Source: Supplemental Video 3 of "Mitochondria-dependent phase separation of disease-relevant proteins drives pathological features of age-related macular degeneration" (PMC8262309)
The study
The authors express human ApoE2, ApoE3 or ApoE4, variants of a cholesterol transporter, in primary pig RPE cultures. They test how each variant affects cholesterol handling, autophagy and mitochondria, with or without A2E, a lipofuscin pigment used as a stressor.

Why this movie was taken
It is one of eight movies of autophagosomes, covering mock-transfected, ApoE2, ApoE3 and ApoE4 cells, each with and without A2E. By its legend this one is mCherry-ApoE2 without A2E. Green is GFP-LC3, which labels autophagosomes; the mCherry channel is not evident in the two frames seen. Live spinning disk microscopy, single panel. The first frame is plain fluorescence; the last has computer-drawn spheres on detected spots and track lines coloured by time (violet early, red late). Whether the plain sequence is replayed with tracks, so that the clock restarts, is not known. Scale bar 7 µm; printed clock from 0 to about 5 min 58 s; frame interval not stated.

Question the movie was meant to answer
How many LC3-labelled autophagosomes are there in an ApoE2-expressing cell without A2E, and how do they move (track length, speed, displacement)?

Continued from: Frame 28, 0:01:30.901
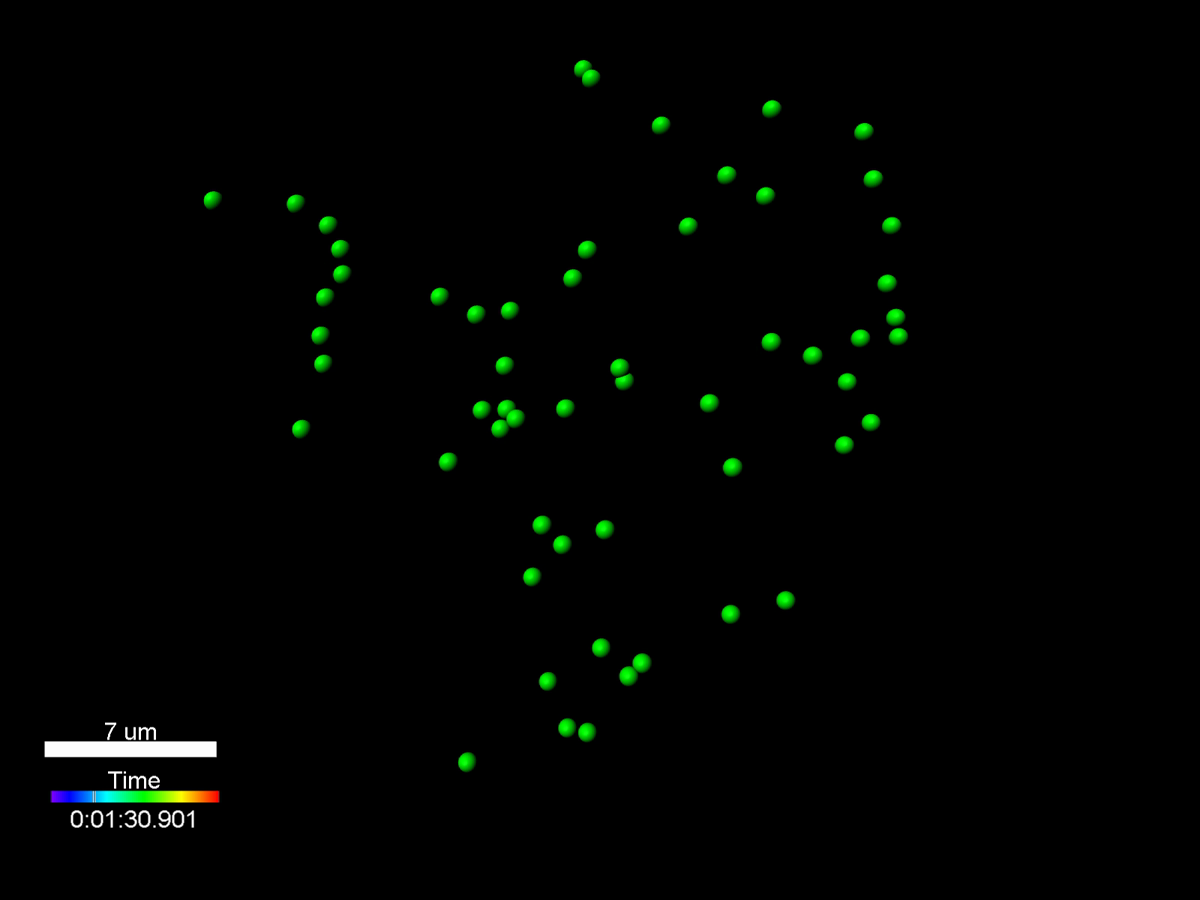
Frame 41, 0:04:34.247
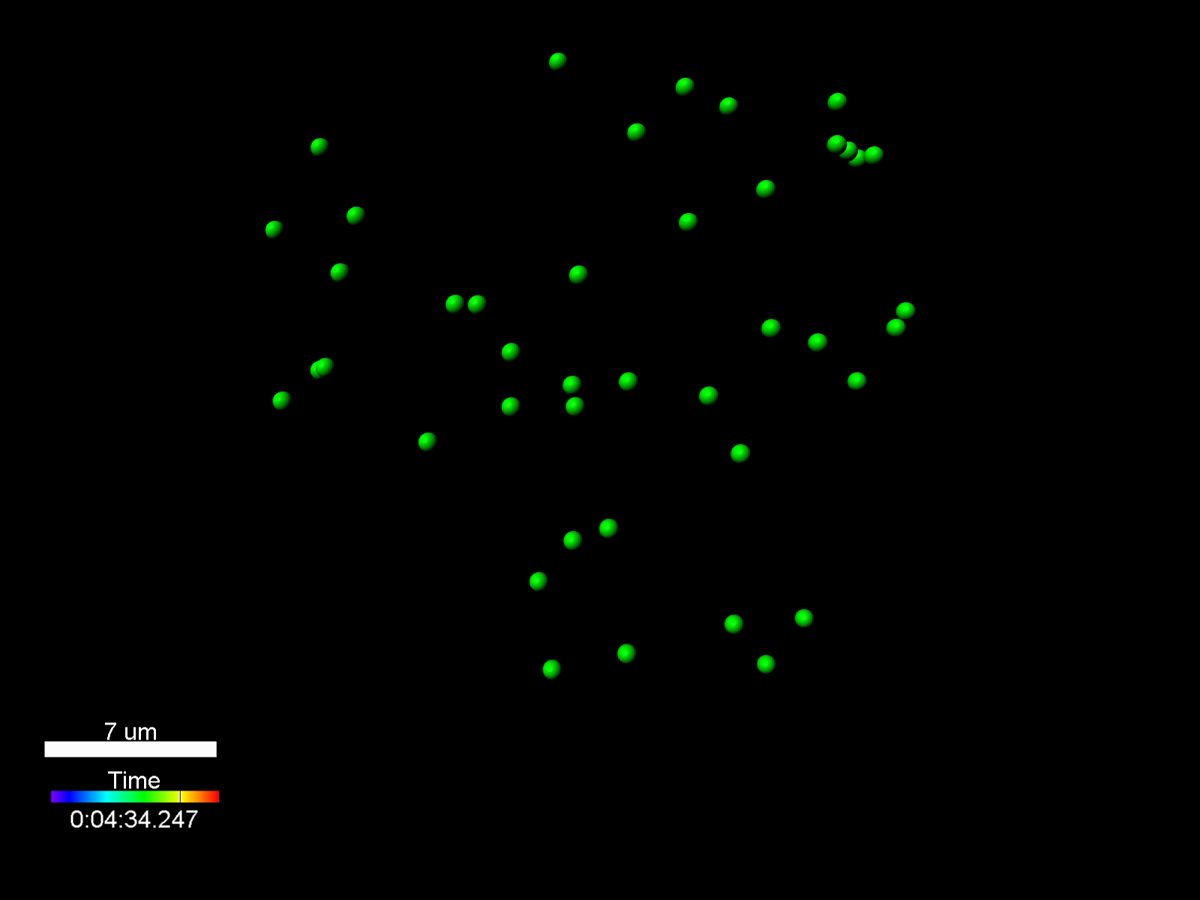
The cell has fewer detectable autophagosomes while most remaining inner ones hold their places: about 57 spots at 1:31, 56 at 2:27, 44 at 3:38 and 42 now. One detection method now also shows the fall seen by eye, but it was applied to a cell whose diffuse GFP signal dims by about 30% over the same minutes, so weak puncta will drop out without being cleared. Dimming is gradual, however, whereas most of the fall comes within about 70 s. Near the lower tip, several spots vanish together by 3:38 and two return by 4:06, which favours local movement out of the focal plane over acid quenching there. An inner group of four also reduces to one, through overlap, defocus or clearance.

The two neighbours below the nucleus move less than about 0.7 µm, supporting tethering or crowding. The row along the nuclear side scatters by 3:10, so its alignment was transient and no lasting confinement is needed. At the upper far corner, spots gather by 4:34 into a line about 1.5 µm long, probably by local transport, although detection may have split one elongated body.

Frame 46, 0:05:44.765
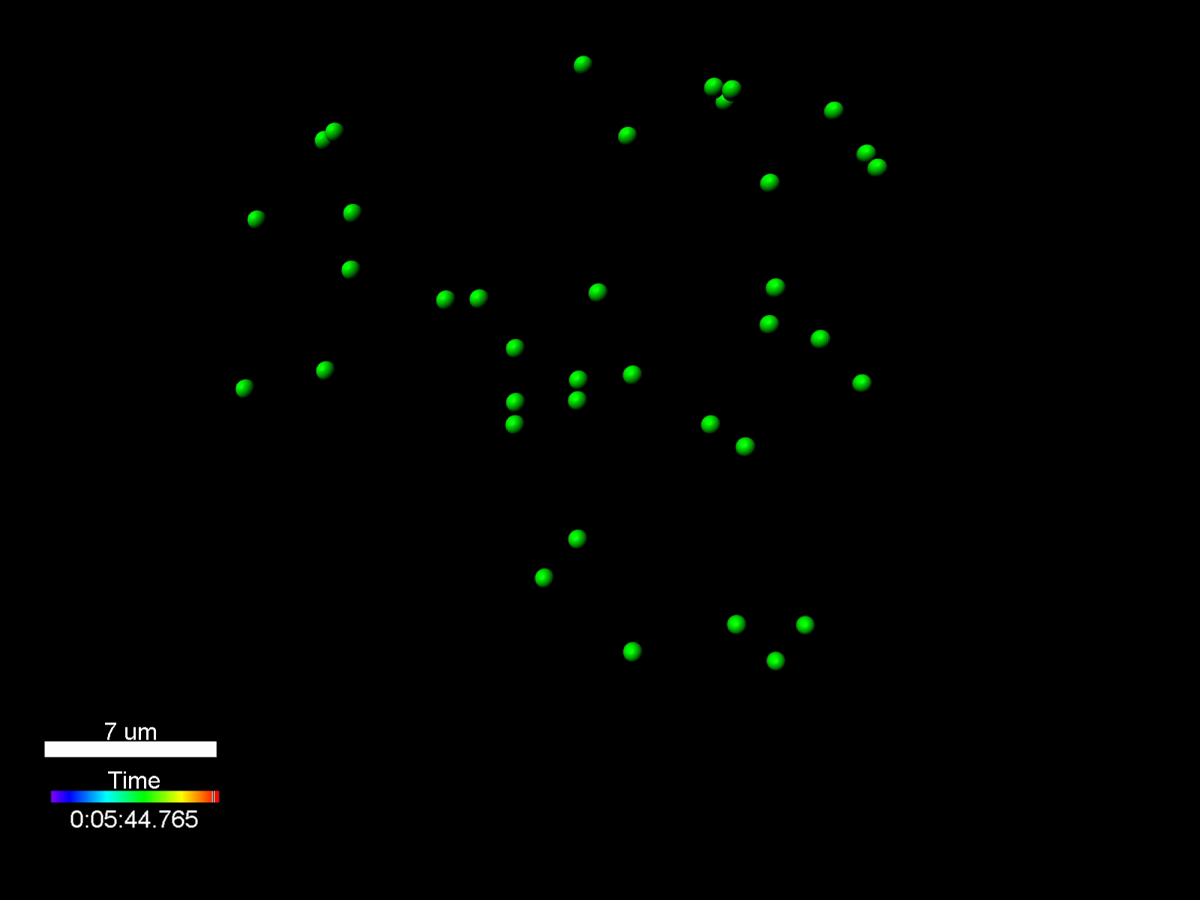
The cell holds most of its inner autophagosomes in place while a few near the margin still move. Below the nucleus, most shift only about 0.2-0.3 µm in 70 s, in nearly the same direction as many lower puncta, though one of the two neighbours goes about 0.4 µm the other way. Much of the common shift is therefore probably cell or stage drift, making the anchoring tighter than it looked.

On the nuclear side, one punctum wavers until 5:31, then moves about 1.2 µm outward in 14 s (at least 0.08 µm/s), against that drift, as expected of a brief motor-driven run. The upper far line opens into an arc about 3.4 µm long by 5:02, so separate autophagosomes fit better than my suggestion of one split body. It is down to two spots by 5:44. Three spots within 1 µm at the upper margin match the elongated body seen earlier, perhaps subdivided by detection.

The count goes 42, 38, 44, 39, 37, so further clearance is not shown.

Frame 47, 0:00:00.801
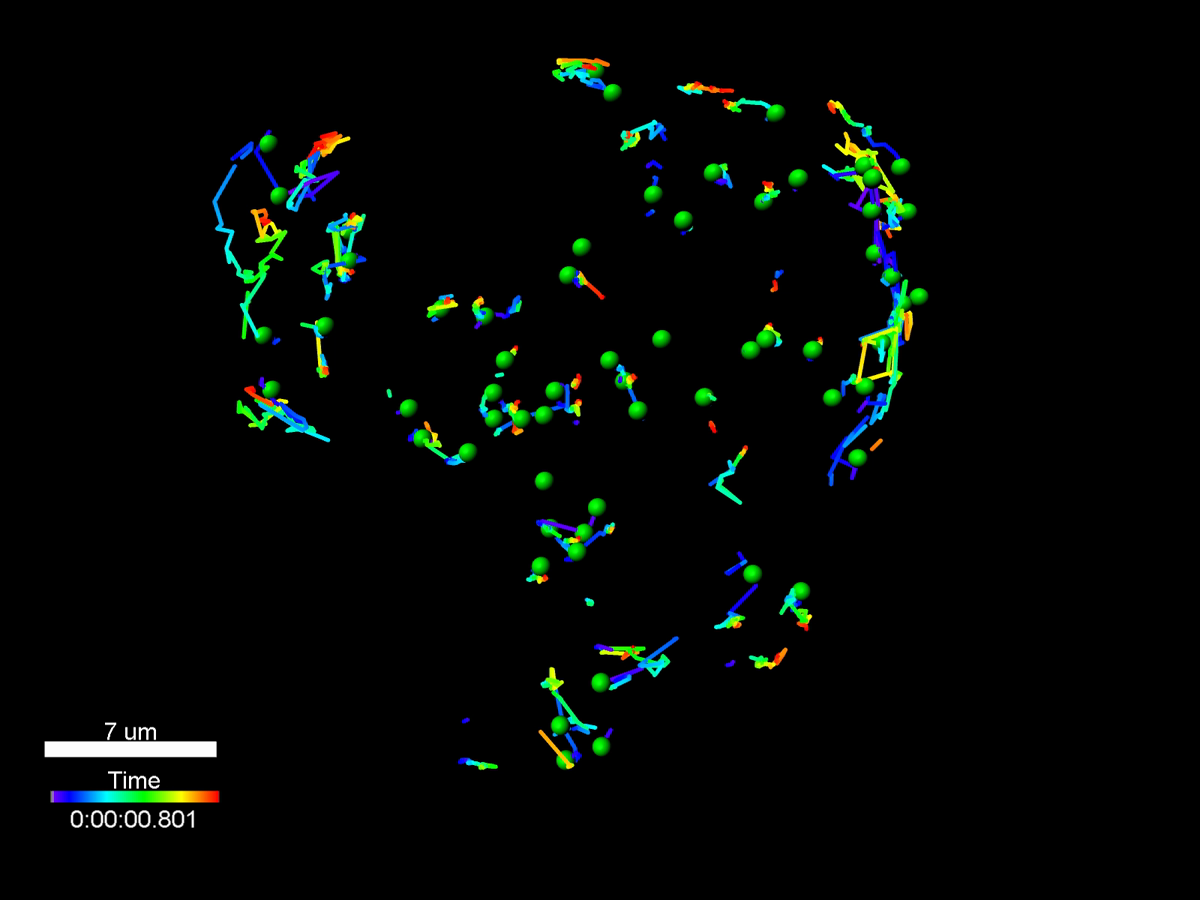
The cell confines its inner autophagosomes but lets peripheral ones travel along its edges. The clock has restarted with about 60 spots back in their starting positions, so this is not recovery from the late fall; the newly drawn tracks cover the whole recording.

Below and beside the nucleus, many tracks stay within about 1 µm. Several end shifted about 0.5 µm the same way, supporting drift plus tethering. One inner punctum near there instead steps about 1.2 µm late. At the upper far corner, a punctum moves about 3.7 µm net along the edge, pausing once midway, then stops. A nuclear-side track runs several micrometres along the margin from early to mid-movie.

Long tracks also parallel the far margin, so my view that transport is clearest on the nuclear side was too narrow. They fit microtubule-guided traffic, but abrupt jumps and a box-like path suggest identity swaps among crowded puncta, which would inflate length and speed. The lower far margin carries few late tracks, matching the chain's fading.

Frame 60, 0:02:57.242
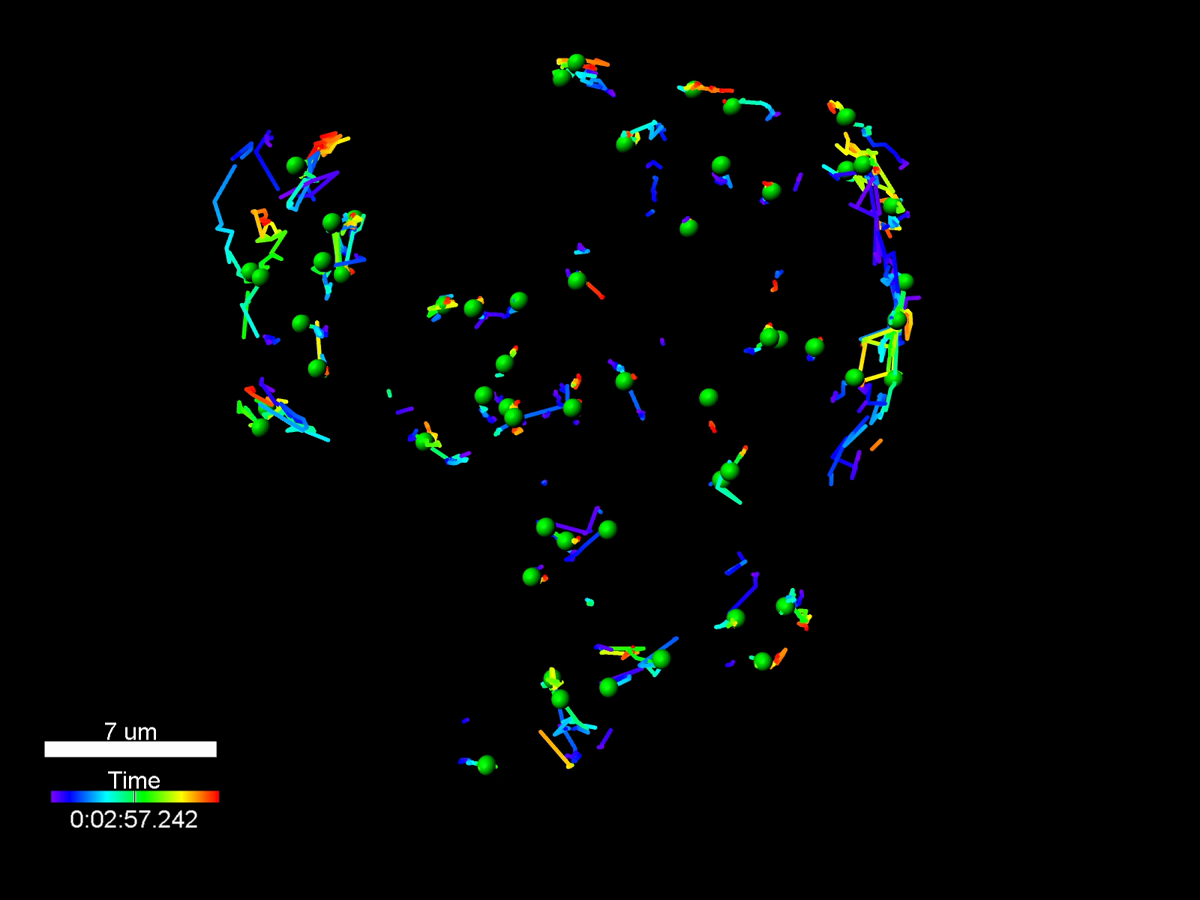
The cell moves one marginal autophagosome in a sustained run while most inner ones stay confined. On the nuclear side, a punctum pauses near the upper edge until about 1:22, then travels roughly 3.5 µm along the margin by 2:03 (at least 0.08 µm/s) and ends beside another. Directed motion along a microtubule explains this better than diffusion. In the lower cytoplasm, by contrast, one spot appears to jump about 1.5 µm by 1:22, after which its group of three holds still to 2:57.

Several isolated inner puncta vanish in place one at a time, by 0:55, 1:22 and 2:03. Acid quenching after lysosomal fusion fits these better than the grouped losses, though defocus remains possible. The lower far margin also empties. New detections partly compensate, leaving about 55 of 60, so most of the fall to 44 comes after 2:57, within about 40 s.

Below the nucleus, a 2.4 µm link ends on two coexisting spots, so it is probably an identity swap.

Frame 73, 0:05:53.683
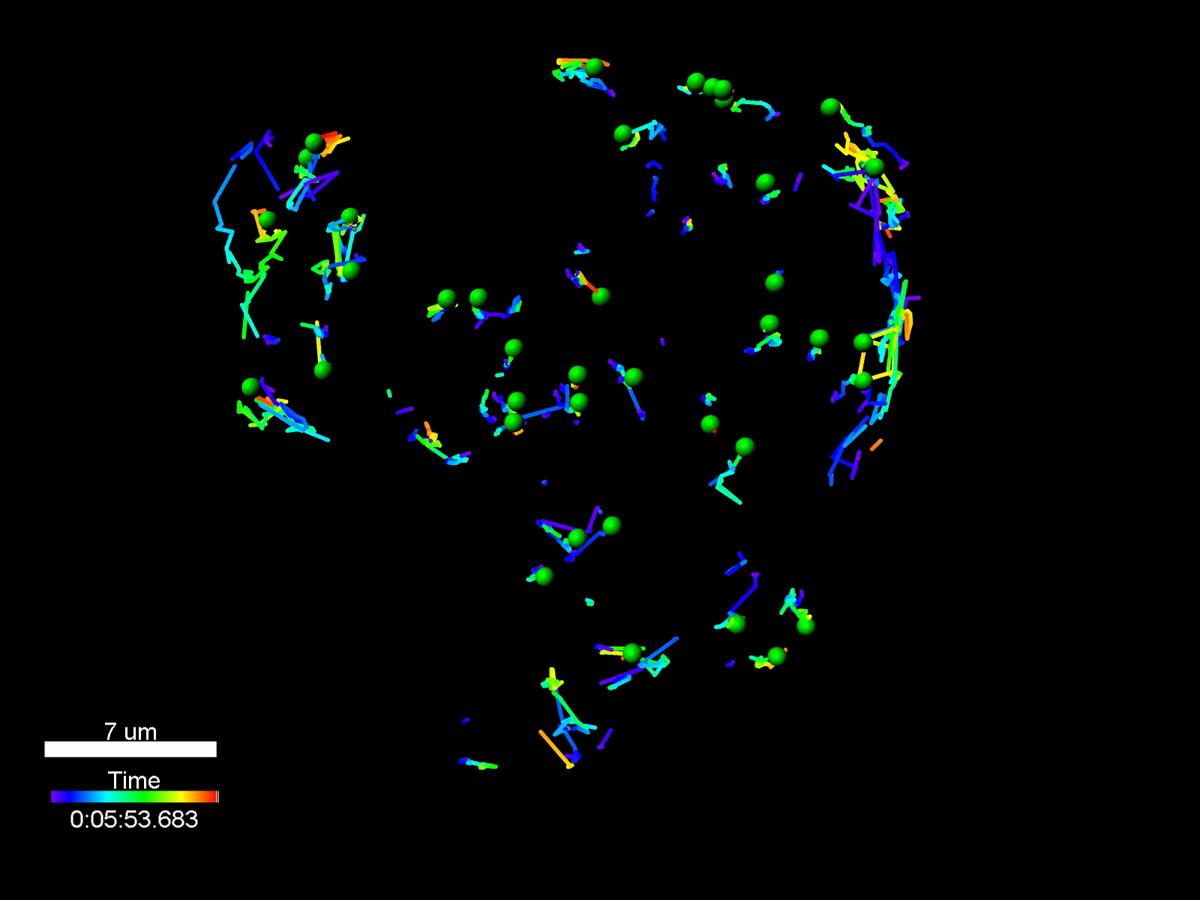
The cell ends with about 39 detected autophagosomes, against 56 at 2:57. Many losses come together by 3:24, below the nucleus, in the lower cytoplasm and on the far side, with several close pairs dropping to one spot. A focus shift of the whole field is unlikely, because the fine cytoplasmic texture stays equally sharp in the plain sequence over these seconds. Overlap, weak puncta sinking below threshold as GFP bleaches, and local movement out of the focal plane fit better than a burst of clearance; the abrupt losses of bright puncta in the lower cytoplasm are too fast for bleaching.

Some later losses are isolated, but on the far side a spot reappears by 5:26 where an early track had ended. This weakens my acid-quenching reading of in-place disappearances.

Inner autophagosomes mostly shift 0.3-0.5 µm in a shared direction, consistent with drift plus tethering. One beside the nucleus instead waits until 5:26, then steps about 1.2 µm across that drift, probably motor-driven. At the nuclear-side margin, one of the paired puncta moves back about 2 µm, mostly before 4:32, so traffic there is bidirectional.

Both inner corners of the far-margin box hold spots together, so that path is probably identity swapping, not one vesicle's journey.

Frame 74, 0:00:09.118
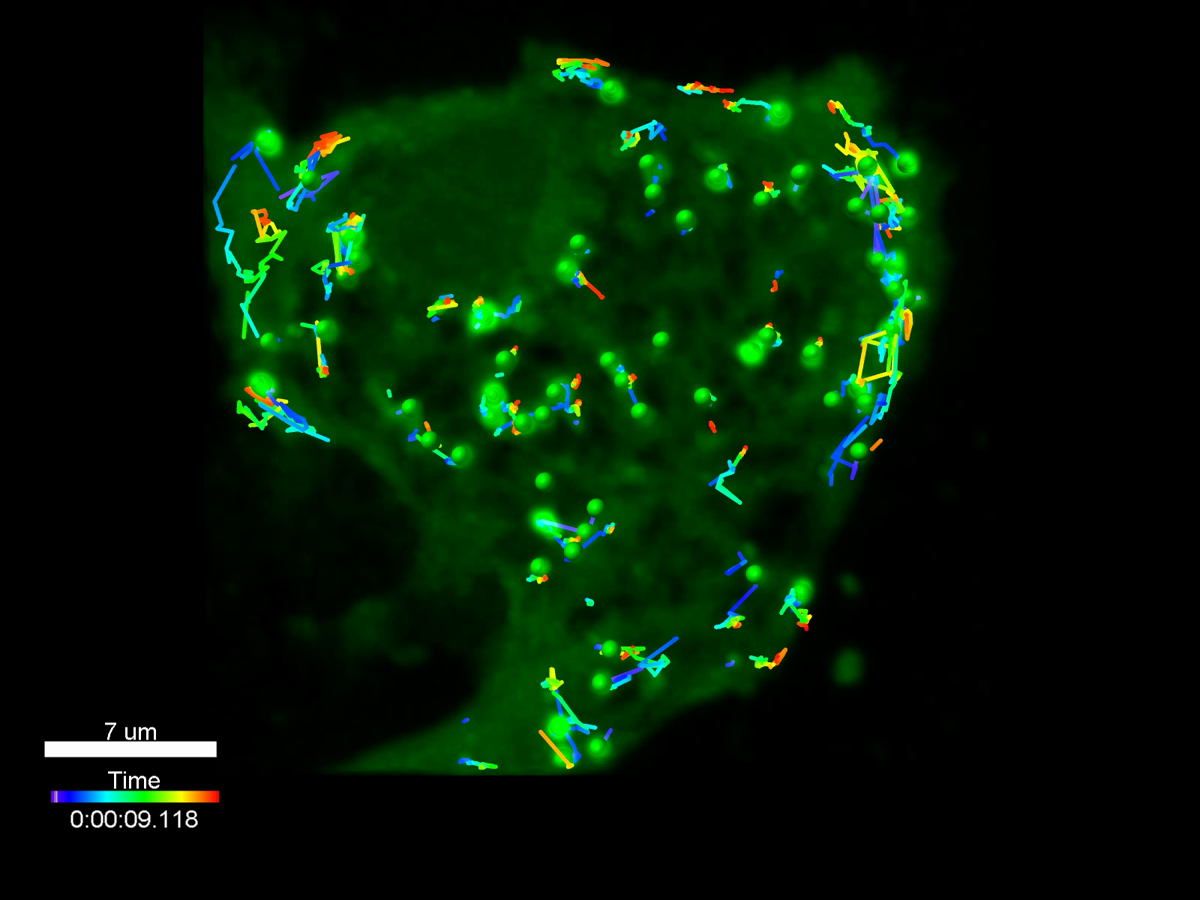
The cell is back in its early state with about 60 detected spots, because the clock has restarted again; this is not recovery from the late fall to 39. The fluorescence is now shown under the spots and full-length tracks, so motion can be placed in its anatomy. Tracks skirt the nucleus, and those on the far side run roughly 1-2 µm inside the cell edge, where a peripheral microtubule array probably guides them.

LC3 content does not obviously set mobility: bright puncta at the upper far corner and on the nuclear side travel, whereas equally bright ones below the nucleus and in the far-side cytoplasm stay confined. Local tracks or tethering explain this better than vesicle load. Several spots sit on faint signal, so a little dimming or defocus could erase them, supporting a partly technical late loss.

On the nuclear side, cytoplasm continues to the cropped field edge, so what I called a margin there need not be the cell's edge, and puncta may enter or leave unseen.

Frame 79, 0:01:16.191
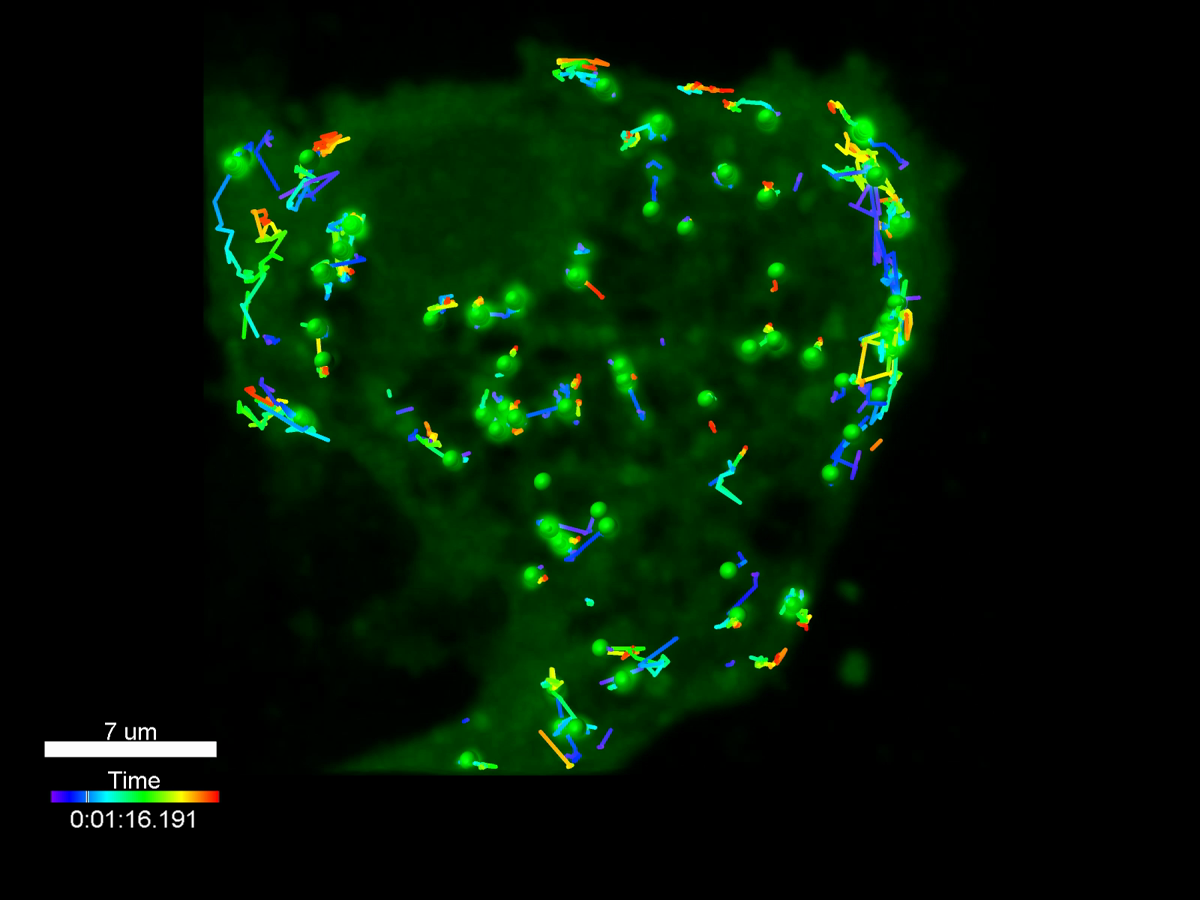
The cell moves several real LC3-positive vesicles in short runs while most inner ones stay put; this is again a replay, so it tests earlier readings. At the upper far corner, a bright punctum waits until 0:36, runs about 1.9 µm along the edge by 1:03 (at least 0.07 µm/s), then stops. Its fluorescence is caught midway at 0:49 and travels with the spot, which argues strongly against an identity swap and supports intermittent motor transport. The cell edge there sprouts small lobes, probably actin-driven ruffling, so some displacement could follow the edge. On the nuclear side, another punctum steps about 1.5 µm within 14 s.

One bright body in the far-side cytoplasm dims in place without vanishing; acid quenching, LC3 loss, bleaching or defocus could each explain it. Near the upper nucleus, a spot drops out while faint signal appears to remain, supporting threshold losses. Far-margin puncta regroup too closely to follow individually, so track lengths there remain uncertain.

